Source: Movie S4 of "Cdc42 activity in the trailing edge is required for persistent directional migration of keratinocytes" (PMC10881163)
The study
The authors use TIRF microscopy of normal human epidermal keratinocytes (NHEK), plated on fibronectin-coated glass, to ask where Rho GTPases are active during migration and how Cdc42 relates to the cytoskeleton and to directional movement.

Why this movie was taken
It films the Cdc42 activity sensor together with a cytoskeletal marker in the same cell. Top row: one cell with the Cdc42 sensor (left) and EGFP-Actin (right). Bottom row: another cell with the Cdc42 sensor (left) and Myosin-II, GFP-NMHCIIa (right). The sensor (mCherry-WASP-GBD) is a translocation sensor that binds active endogenous Cdc42; it is shown in false colour, from dark purple (low) to yellow-white (high). Actin and Myosin-II are in greyscale. TIRF shows signal close to the glass. No drug or knockdown is described for these cells. One frame every 3 s, printed clock 00:00 to 09:54 min:sec. Scale bars 10 µm.

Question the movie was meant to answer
Where in a moving keratinocyte is the Cdc42 sensor signal, and how does it relate in space and time to actin and Myosin-II and their movements?

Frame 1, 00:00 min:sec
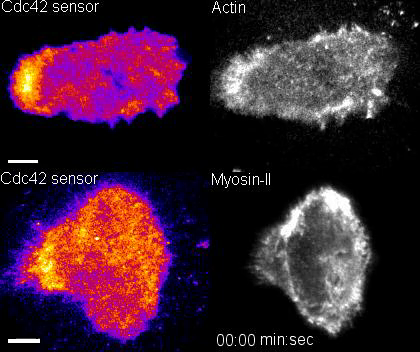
A migrating keratinocyte must coordinate two activities: actin polymerisation pushes membrane forward at the front, while Myosin-II pulls on actin filaments to contract the body and retract the rear, with adhesions to fibronectin transmitting the force. Cdc42 is a membrane-bound GTPase switch. In its GTP-bound form it recruits effectors such as WASP-family proteins, which in other cells activate Arp2/3-driven actin branching, and MRCK, which promotes Myosin-II activity (PMC3940853). The sensor carries WASP's GTPase-binding domain, so it gathers where endogenous Cdc42 is active; the movie asks whether those sites precede, overlap or follow actin and myosin.

Both cells are already polarised. In the elongated cell, active Cdc42 forms a broad band at the rounded end, where actin is also dense. Either a protrusive front or a contractile rear would look like this, so the band alone does not give the direction. The opposite end is jagged, with bright actin along its flanks. In the second cell, active Cdc42 peaks within a small lobe, somewhat behind its outermost margin. Myosin-II there is dimmer than in the arc across the lobe's base and the thick peripheral bundles, yet clearly above the level of the cell's interior. Contractile machinery is therefore present in the Cdc42-rich lobe too. One frame cannot establish direction of travel; the next frames must show which edges advance.

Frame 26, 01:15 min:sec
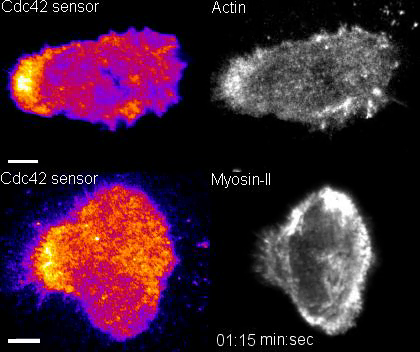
Actin and Myosin-II are streaming inward through the Cdc42-rich zone of each keratinocyte, so this zone behaves like a retracting, contractile edge more than a pushing one. In the elongated cell, the active-Cdc42 band brightens but stays at the rounded end, over dense actin whose features move toward the cell body at about 2–4 µm/min while the margin barely moves. Filaments must therefore be assembled near the edge about as fast as they are carried away. Meanwhile the flank grows outward by about 1 µm beside a second, brightening Cdc42 patch, and a thin actin fibre is visible beyond the jagged end.

In the second cell, the lobe becomes blunter as its tip withdraws by about 1.5 µm, and active Cdc42 shifts with it toward the body, behind a spiky margin. Short Myosin-II strands in the lobe also move inward, at roughly 3–5 µm/min, while the arc at its base stays put and fades a little; the bundle on one flank thins. The opposite side spreads outward by 1.5–2 µm, so the cell is shifting away from its Cdc42-rich lobe. Cdc42 could promote this flow through MRCK, though nothing here tests that.

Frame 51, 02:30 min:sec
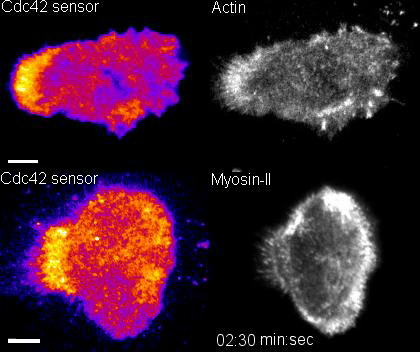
The second keratinocyte keeps moving away from its main Cdc42 zone. Its active Cdc42 consolidates into a band across the lobe, and band and spiky margin draw about 1–1.5 µm further inward, closing on the fading Myosin-II arc at the base. Fresh Myosin-II strands overlap the band and stream toward the arc, so Myosin-II flows through the Cdc42 zone instead of lying apart from it. The opposite edge spreads most quickly, by about another 1–1.5 µm on its upper half. Its new rim holds little Myosin-II but somewhat raised Cdc42 signal, as expected where the cell extends before contractile bundles fill in. A second Cdc42 patch strengthens lower on that side, beside the thick bundle. Internal Myosin-II strands become more diffuse, probably through filament rearrangement.

In the elongated cell, active Cdc42 spreads along the rounded margin into a crescent, which withdraws slightly while actin keeps flowing inward. The flank point lengthens by about 2 µm beside its Cdc42 patch. Patch and point have grown together since the first minute, so the movie shows association but no clear lead by Cdc42. The tip itself carries little sensor and only faint actin, while a brighter actin bundle crosses its base.

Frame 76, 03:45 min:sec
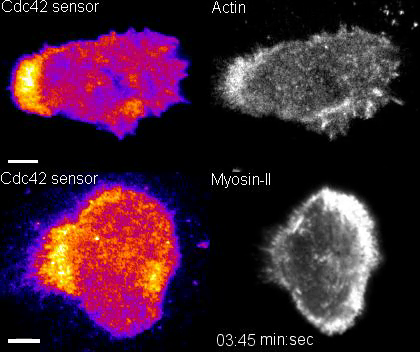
The second keratinocyte is reinforcing its spreading side while its Cdc42-rich lobe goes on retracting. The Cdc42 band moves about another 1.5 µm toward the body with the margin, and inflowing Myosin-II strands gather into a ridge that nears the dimming arc at the base. On the opposite side, the advance slows as the Myosin-II-poor rim fills with a thick, bright bundle and its rim Cdc42 signal subsides; the bundle may be bracing the newly spread edge or halting it. The lower Cdc42 patch condenses into a small, strong spot on the inner side of this bundle. Recruitment through MRCK is possible, but the movie shows only proximity. Late in the interval, a Cdc42-rich rim appears beside the lobe, near a thinning Myosin-II bundle, so the two signals do not simply rise together.

In the elongated cell, the crescent at the rounded end draws back into a compact, bright band over inward-flowing actin, and the margin holds its position. The flank patch becomes more compact without clear overall dimming, while the actin bundle across the protrusion's base lengthens and the tip gains another 1 µm or so. The thin actin fibre at the jagged end thickens, so it is probably a filopodium-like spike being reinforced.

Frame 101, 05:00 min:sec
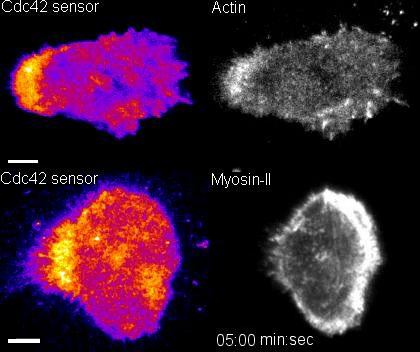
Cdc42 activity now shows different lifetimes within one cell: a durable zone in the retracting lobe and short-lived zones elsewhere. In the second keratinocyte, the lobe's Cdc42 band moves only slightly further inward, while Myosin-II strands keep streaming through it and now largely merge with the old arc at its base. Band and Myosin-II ridge have drawn to within about 3 µm of each other. The spot beside the thick bundle spreads, fades near 04:24, then partly recovers. The bundle persists throughout, so its Myosin-II does not track this fluctuation. A weak Cdc42 patch also comes and goes mid-cell, near a Myosin-II cluster already present; closer membrane–glass contact could contribute to both signals.

The rim beside the lobe loses its sharp Cdc42 signal within about 12 s. The flank margin there stays in place as the neighbouring Myosin-II bundle becomes patchier and short strands begin to move inward from it, so this brief activation produced no spreading.

In the elongated cell, the flank's Cdc42 patch becomes more diffuse and its actin bundle fragments, so that reinforcement was temporary. Sensor signal falls across the whole footprint as well as in the rounded-end band, so bleaching or changed contact with the glass probably adds to its dimming. That margin withdraws slightly, while the spike at the opposite end becomes wide enough to carry sensor.

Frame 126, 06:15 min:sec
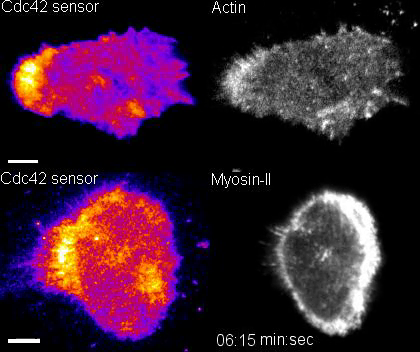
Active Cdc42 and Myosin-II are settling into adjacent zones along the second keratinocyte's retracting side. Its Cdc42 band loosens, then re-intensifies by about 06:03 and extends as a strip along the neighbouring flank. Meanwhile inflowing Myosin-II strands have replaced the separate arc with one smooth, continuous ridge just behind the band, about 2–3 µm from its peak. The strands still move inward at roughly 3–5 µm/min, and similar inward movement is now clear along the flank where the Cdc42 strip forms. The lobe's margin withdraws by nearly another 1 µm, so this organisation accompanies retraction. Along the flank the strip follows the thinner peripheral Myosin-II closely, so the separation is clearest in the lobe.

The opposite Cdc42 patch tightens beside a persistent thick bundle, and the lower edge on that side spreads outward by about 1 µm. The mid-cell patch disperses while its Myosin-II cluster remains, which weakens closer membrane contact as their shared cause.

In the elongated cell, the rounded-end Cdc42 band recovers, so bleaching was not the main reason for its earlier dimming. Sensor signal across the body also rises modestly, so changed contact with the glass may contribute. Actin in the band does not rise with it, but continues to flow inward beneath a nearly stationary margin.

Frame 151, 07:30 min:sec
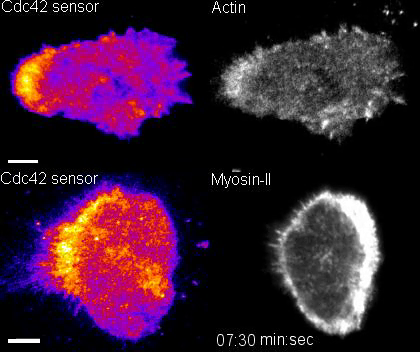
Active Cdc42 is joining into one continuous zone along the retracting side of the second keratinocyte. The flank strip weakens around 06:39–06:54, then sharpens into a narrow line by 07:18 that merges with the lobe's band. This suggests renewed local activation there, perhaps by neighbouring regions reinforcing one another. Beneath the strip the peripheral Myosin-II remains thin, with short outward spikes whose features move inward, but it brightens modestly as the strip sharpens. Here Cdc42 and Myosin-II rise together, consistent with Cdc42 favouring a contractile edge, though both could respond to another signal. The lobe's withdrawal has slowed to less than about 0.5 µm.

The opposite Cdc42 patch contracts to a bright point near 06:54, then spreads and ends weaker and closer to the edge, while its thick Myosin-II bundle persists and brightens. Mid-cell, the Myosin-II cluster becomes diffuse although weak Cdc42 signal remains, further evidence that the two are not locked together.

In the elongated cell, the rounded-end band flattens into a crescent over dense, inward-flowing actin and dips briefly before recovering. The flank patch breaks into small spots as its actin bundle shortens. Neither end shifts by more than about half a micrometre, and the rounded end still creeps inward, so the polarity outlasts these fluctuations without visible advance at the Cdc42-rich end.

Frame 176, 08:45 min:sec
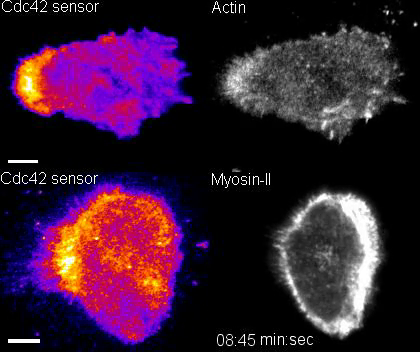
Cdc42 activity in the second keratinocyte keeps one stable centre while its extensions switch on and off. The band in the retracting lobe persists, with Myosin-II still flowing inward through it. The flank strip weakens by 08:06, returns by 08:21–08:33, then becomes diffuse again; its merger with the band was therefore temporary. Peripheral Myosin-II beneath the strip climbs to a maximum near 08:30 without the same dips, so it shares the strip's slower rise but not its fast cycling. GTPase cycling could explain the repeated recovery of Cdc42.

The opposite patch broadens, briefly forms a ring-like spot at 08:33, then shrinks. By 08:45 a thin Cdc42 arc appears higher on that side, inside a Myosin-II bundle whose outer part now looks looser and more fibrous. The edge there bulges about 1 µm, leaving a rim with less Myosin-II. This repeats the earlier pairing of outward spreading with a Myosin-II-poor rim and raised Cdc42 signal; local loosening may permit spreading.

In the elongated cell, the rounded-end Cdc42 crescent sharpens while the actin beneath grows more diffuse but keeps flowing inward, and the margin still does not advance. The flank's small Cdc42 spots fade into a weak patch, yet its actin reappears as distinct thin bundles, so actin bundling there does not require strong concurrent Cdc42 signal.

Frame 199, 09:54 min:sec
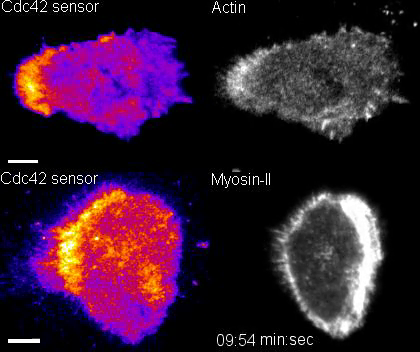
The second keratinocyte is re-forming one continuous Cdc42-active crescent along its retracting side. The flank strip sharpens by 09:09, rejoins the lobe's band and persists to 09:54, so this edge repeatedly reactivates while the margin holds nearly still. The peripheral Myosin-II beneath the strip falls back and becomes more spiky even as Cdc42 stays high, so the two did not keep rising together. Within the lobe, the Cdc42 band ends about 2 µm outside a bright Myosin-II ridge into which strands still flow.

On the opposite side, the thin Cdc42 arc fades. The Myosin-II bundle stays split, with a thick inner part and a fainter outer fringe ending in a thin strand at the edge, so its loosening has not reversed, and the edge does not retract. The lower Cdc42 patch fluctuates beside the thick bundle without a matching Myosin-II change, so no simple exclusion rule holds.

In the elongated cell, the rounded-end Cdc42 band dims modestly as actin gathers into a clearer crescent there, and the margin withdraws by about 0.4 µm. The flank actin bundles fade again. Across ten minutes, Cdc42 marks a durable polarity in both cells, at the end where actomyosin flows inward. The second cell's footprint has shifted nearly 4 µm away from that end; the elongated cell's has shifted by little more than 1 µm.

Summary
Cdc42-GTP recruits effectors that can promote actin branching or Myosin-II contraction, so its effect depends on which effectors it meets. Both keratinocytes keep one dominant Cdc42 zone from 00:00 to 09:54, and that zone lies at a retracting edge with steady inward cytoskeletal flow. In the elongated cell, the Cdc42- and actin-rich rounded end withdraws by about 1.5 µm while a flank protrusion grows by roughly 4–5 µm, starting in the first minute and mostly complete by 03:45. In the second cell, the Cdc42-rich lobe draws in by 5–6 µm while the opposite side spreads outward by about 3–5 µm, so the footprint shifts nearly 4 µm away from the lobe. Actin (about 2–4 µm/min) and Myosin-II (about 3–5 µm/min) stream inward through these zones throughout, much faster than the margins retreat. The second cell's Cdc42 band moves bodyward as Myosin-II strands flow through it and merge with the arc at its base by about 05:00. A flank strip then joins the band (07:18–07:30), dissolves, and rejoins (09:09–09:54). Smaller patches fluctuate, so durable polarity coexists with rapid local switching.

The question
Largely answered for position and movement. The sensor is concentrated at the trailing edge, clearly in the second cell and probably in the elongated one. In the elongated cell it overlaps dense, inward-flowing actin, but their intensities do not rise and fall together. In the second cell it overlaps inward-moving Myosin-II strands from the start and settles 2–3 µm outside the Myosin-II ridge they feed (05:00–09:54). The link is with where actomyosin flows, not with how much Myosin-II is present: the thickest bundle lies opposite and shows no comparable inward streaks. Other cells in this study agree: a Cdc42 sensor cell followed for 39 min moves away from its Cdc42-rich edge, and MRCKβ gathers at such an edge as it retracts. The companion actin-flow movie also shows less fast flow in the two Cdc42-depleted cells than in the control. Elsewhere, MRCK has been linked to actomyosin retrograde flow (PMC3940853). This movie cannot show causality, and it has one cell per marker.

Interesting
1. The second cell spreads first and gains a thick bundle afterwards. Its upper opposite edge advances with a Myosin-II-poor rim and raised Cdc42 signal (00:00–02:30), then slows as Myosin-II fills in (03:00–04:30); a smaller spread near 08:45 again has a sparse rim. The bundle may brace or halt a spreading edge. The order is fairly certain, its meaning is not. Paxillin labelling, traction microscopy and local Myosin-II inhibition would test this.

2. The elongated cell's flank protrusion grows while a neighbouring Cdc42 patch brightens, and outlasts its fading. Cdc42 may help initiate protrusion there even though the main zone retracts, perhaps through different effectors. Confidence is low, from one event without a clear lead. Brief optogenetic Cdc42 activation at front and rear, with N-WASP and MRCK imaged, would separate the two roles.

3. Inward Myosin-II movement becomes clear along the second cell's flank from about 03:45, as the Cdc42 strip develops there. Cdc42 could extend the flowing zone through MRCK, or flow could concentrate Cdc42 or its activators. The coincidence is moderately certain, the direction unknown. MRCK inhibition, and blocking flow with blebbistatin while watching the sensor, would distinguish them; a membrane marker would control for contact with the glass.

